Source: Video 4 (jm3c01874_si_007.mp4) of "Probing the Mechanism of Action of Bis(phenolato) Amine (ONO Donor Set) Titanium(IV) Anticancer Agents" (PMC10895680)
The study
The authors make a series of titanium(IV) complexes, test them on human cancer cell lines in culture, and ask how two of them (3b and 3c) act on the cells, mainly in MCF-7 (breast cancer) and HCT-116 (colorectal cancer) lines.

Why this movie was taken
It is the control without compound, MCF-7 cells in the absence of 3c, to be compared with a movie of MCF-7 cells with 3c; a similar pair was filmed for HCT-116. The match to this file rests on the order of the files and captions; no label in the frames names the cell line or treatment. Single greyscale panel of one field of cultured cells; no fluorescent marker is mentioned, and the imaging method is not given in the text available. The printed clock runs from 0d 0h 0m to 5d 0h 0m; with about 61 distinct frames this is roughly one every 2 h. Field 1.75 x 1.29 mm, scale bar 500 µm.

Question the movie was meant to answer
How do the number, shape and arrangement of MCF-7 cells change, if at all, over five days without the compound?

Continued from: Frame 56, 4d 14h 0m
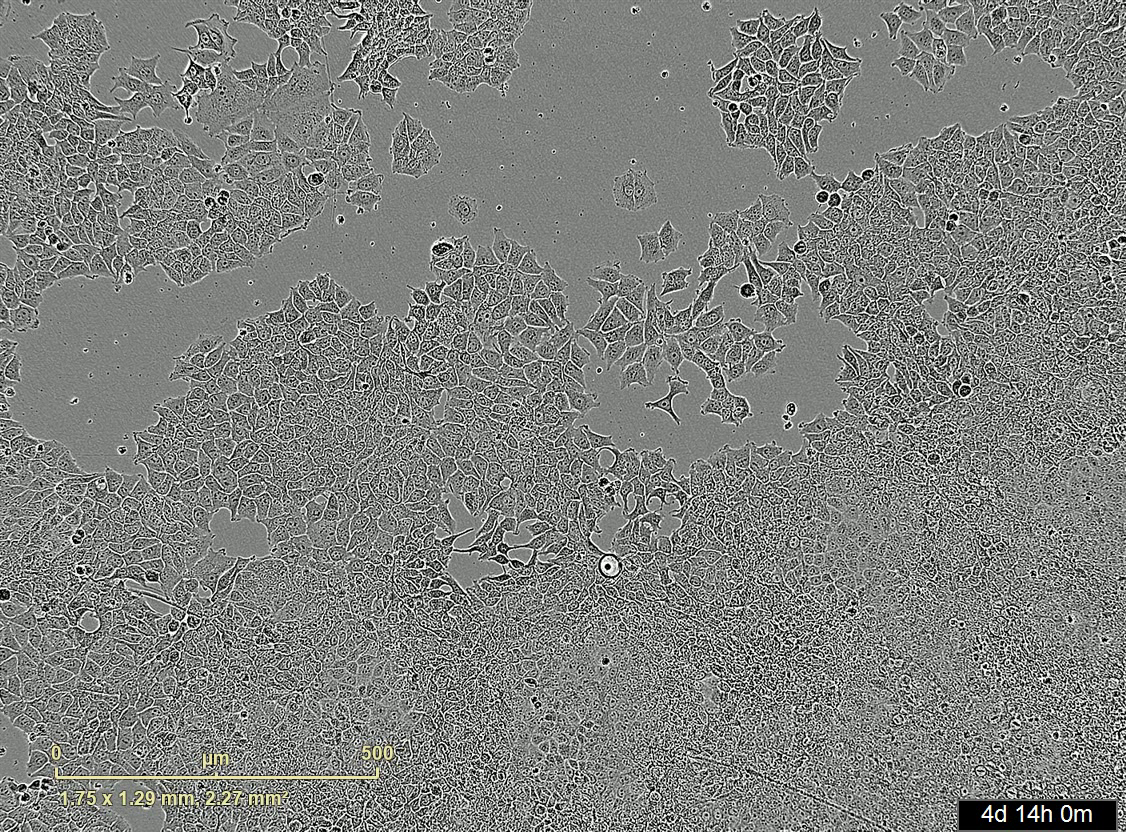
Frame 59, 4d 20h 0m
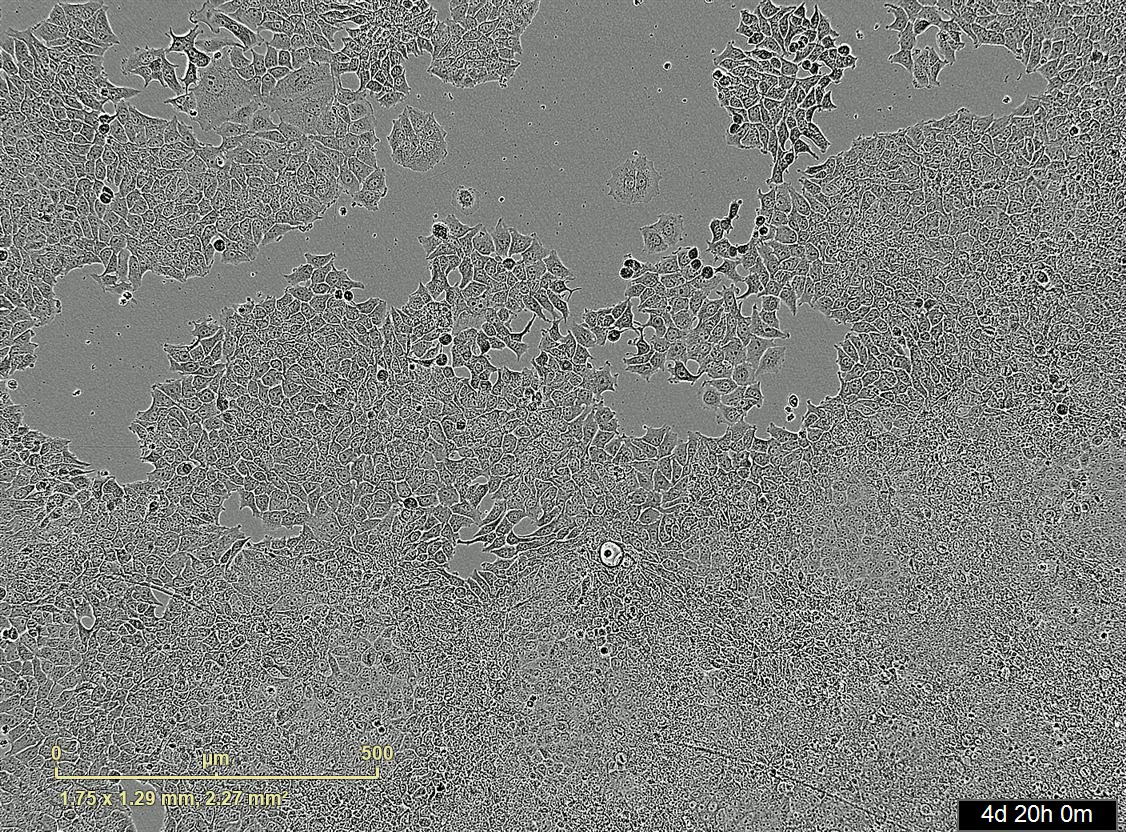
Crowding has not silenced the cycle in most of the culture, because a broad burst of rounding crosses the lower-left sheet at 4d 16h and much of it is flat again by 4d 18h, as mitosis would produce. Rounding then appears near the central cleft at 4d 18h, briefly opening gaps that mostly reseal by 4d 20h. By 4d 20h, it has loosened the top of the central column into tapered and round cells. The oldest, densest lower-right sheet differs: distinct round cells, often ten to twenty at a time between 2d 8h and 3d 8h, are now almost absent. Division there has probably slowed, though tight packing also hides rounding.

Neighbouring groups meanwhile fuse. The islands right of centre reach the column, and the star-shaped cell below them first becomes slender, then appears to join their edge, probably by crawling. The divided pair beneath the top island has spread into one cohesive patch.

Closure is uneven: the gap above the dying body seals by 4d 16h, whereas the cleft's base hole persists near 2,000 µm² between slender cells, still suggesting tension. The hole beside the dome stops shrinking as nearby cells round at 4d 16h, then narrows again, so division probably disrupts its once-smooth rim.

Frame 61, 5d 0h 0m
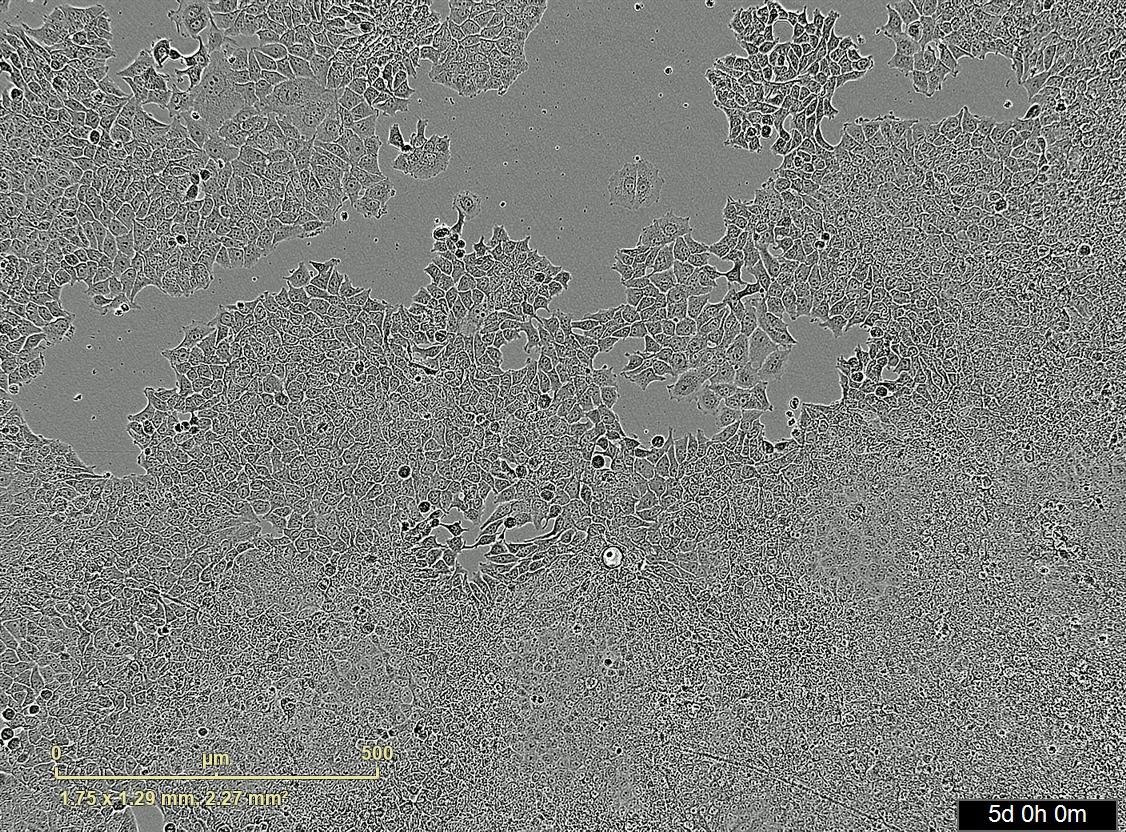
After five days the cells have built a largely continuous epithelial sheet that is still dividing in places. It covers about 85% of the field: nearly all of the densely seeded lower half, but only about three quarters of the upper half. Along the central column's crest, many cells round up at 4d 22h and small, packed flat cells replace most of them by 5d 0h; round cells at the dome's left edge also mostly resolve, fitting mitosis. New rounding opens gaps beside the right-hand bay and around the cleft's base. The base hole itself has finally begun to close, from about 2,000 to 1,000 µm² since 4d 20h, although slender cells still border it.

The hole beside the dome is reduced to slits. The divided pair has joined the island below, and the loosened top island now merges broadly with the right-hand sheet. The isolated broad patch, the cell that rounded at 4d 2h, has a central seam and nearly twice its former footprint, as its divided sister had; two adjoining daughters are likely, but binucleation remains possible.

The control baseline is therefore expansion from scattered cells to a cohesive sheet, with limited visible death. Division persists outside the densest lower-right sheet, where round cells are now rare, so slowing by crowding is likely there.

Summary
These untreated epithelial cancer cells, MCF-7 by file order but possibly HCT-116, build an epithelium by attaching, dividing and keeping or regaining contact with neighbours. At 0d 0h they are mostly single, either compact or newly spread, and cover about 6% of the field. By 0d 16h many have flattened and some daughters stay paired. Islands then grow through division, slow migration and merging, and by 2d 8h the densely seeded lower region holds packed polygonal patches.

Groups of cells repeatedly round up, loosen from neighbours and respread within about 2–8 h, often as more cells. Mitosis explains this best: cells retract, divide and re-form contacts, probably through integrins and E-cadherin, which are not labelled here. The arch of contracted cells at 3d 4h becomes a fuller island by 3d 8h. Traced mid-field daughters divide again after about 12–16 h.

From about 3d 0h, advancing margins fuse islands and close most gaps. Cover rises from about 38% at 3d 0h to 72% at 4d 6h and 85% at 5d 0h, with open substrate mainly in the upper half. Visible death is limited. Rounding continues, but becomes rare in the densest lower-right sheet after about 4d 4h.

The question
Cell number rises strongly. Shape changes from round, angular or spindle-like single cells to small, packed polygons, with brief rounding throughout. Arrangement changes from scattered cells (0d 0h), to islands (2d 8h), to fused sheets (3d 8h, 4d 6h), to a sheet covering about 85% of the field (5d 0h).

The movie answers this clearly for untreated cells, but not securely for MCF-7. The identical recording is deposited twice in the set (si_005 and si_007), so one file probably stands in for another control and nothing in the frames says which line it shows. The short cycle is closer to the roughly 16 h reported for HCT-116 (PMC6299096) than to about 20 h in MCF-7 (PMC2747574), which is suggestive, not decisive. Cells in the densest sheet cannot be counted reliably, and one field gives no measure of variability. In the set's other two movies (si_004, si_006), unlabelled but probably treated, cells stay scattered, round up and shrink without building islands; which of them this control matches is uncertain.

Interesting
1. Neighbours round in bursts (2d 8h, 3d 4h), even when barely touching. Two separated sisters rounding together at 2d 10h favour shared ancestry, and in HCT-116 sister cycle times correlate strongly (PMC6299096). A soluble cue or collective contraction could also contribute. I am confident of the clustering, moderately of its cause. Lineage tracking with a FUCCI cycle reporter and labelled histone would separate these.

2. Cycle length varies widely. The two broad upper-middle cells are sisters from a division at 1d 18h; neither divides again until 4d 2h and 4d 12h, about 56 and 66 h later, while other cells cycle in 12–16 h. The later one clearly gives two cells; the earlier one shows a central seam at 5d 0h. A smaller solitary cell to their left shows no division in five days. Shared inheritance of a slow state is plausible; polyploidy or senescence is a guess. Live DNA and membrane labels and senescence staining would test this.

3. The hole at the cleft's base stays near 2,000 µm² between slender cells from 4d 8h to 4d 20h while the larger hole beside the dome closes, then halves by 5d 0h. Tension from neighbouring sheets, renewed by rounding cells, may delay closure. Confidence in the delay is high, in tension moderate to low. Laser ablation, traction mapping or mild myosin inhibition could test it.

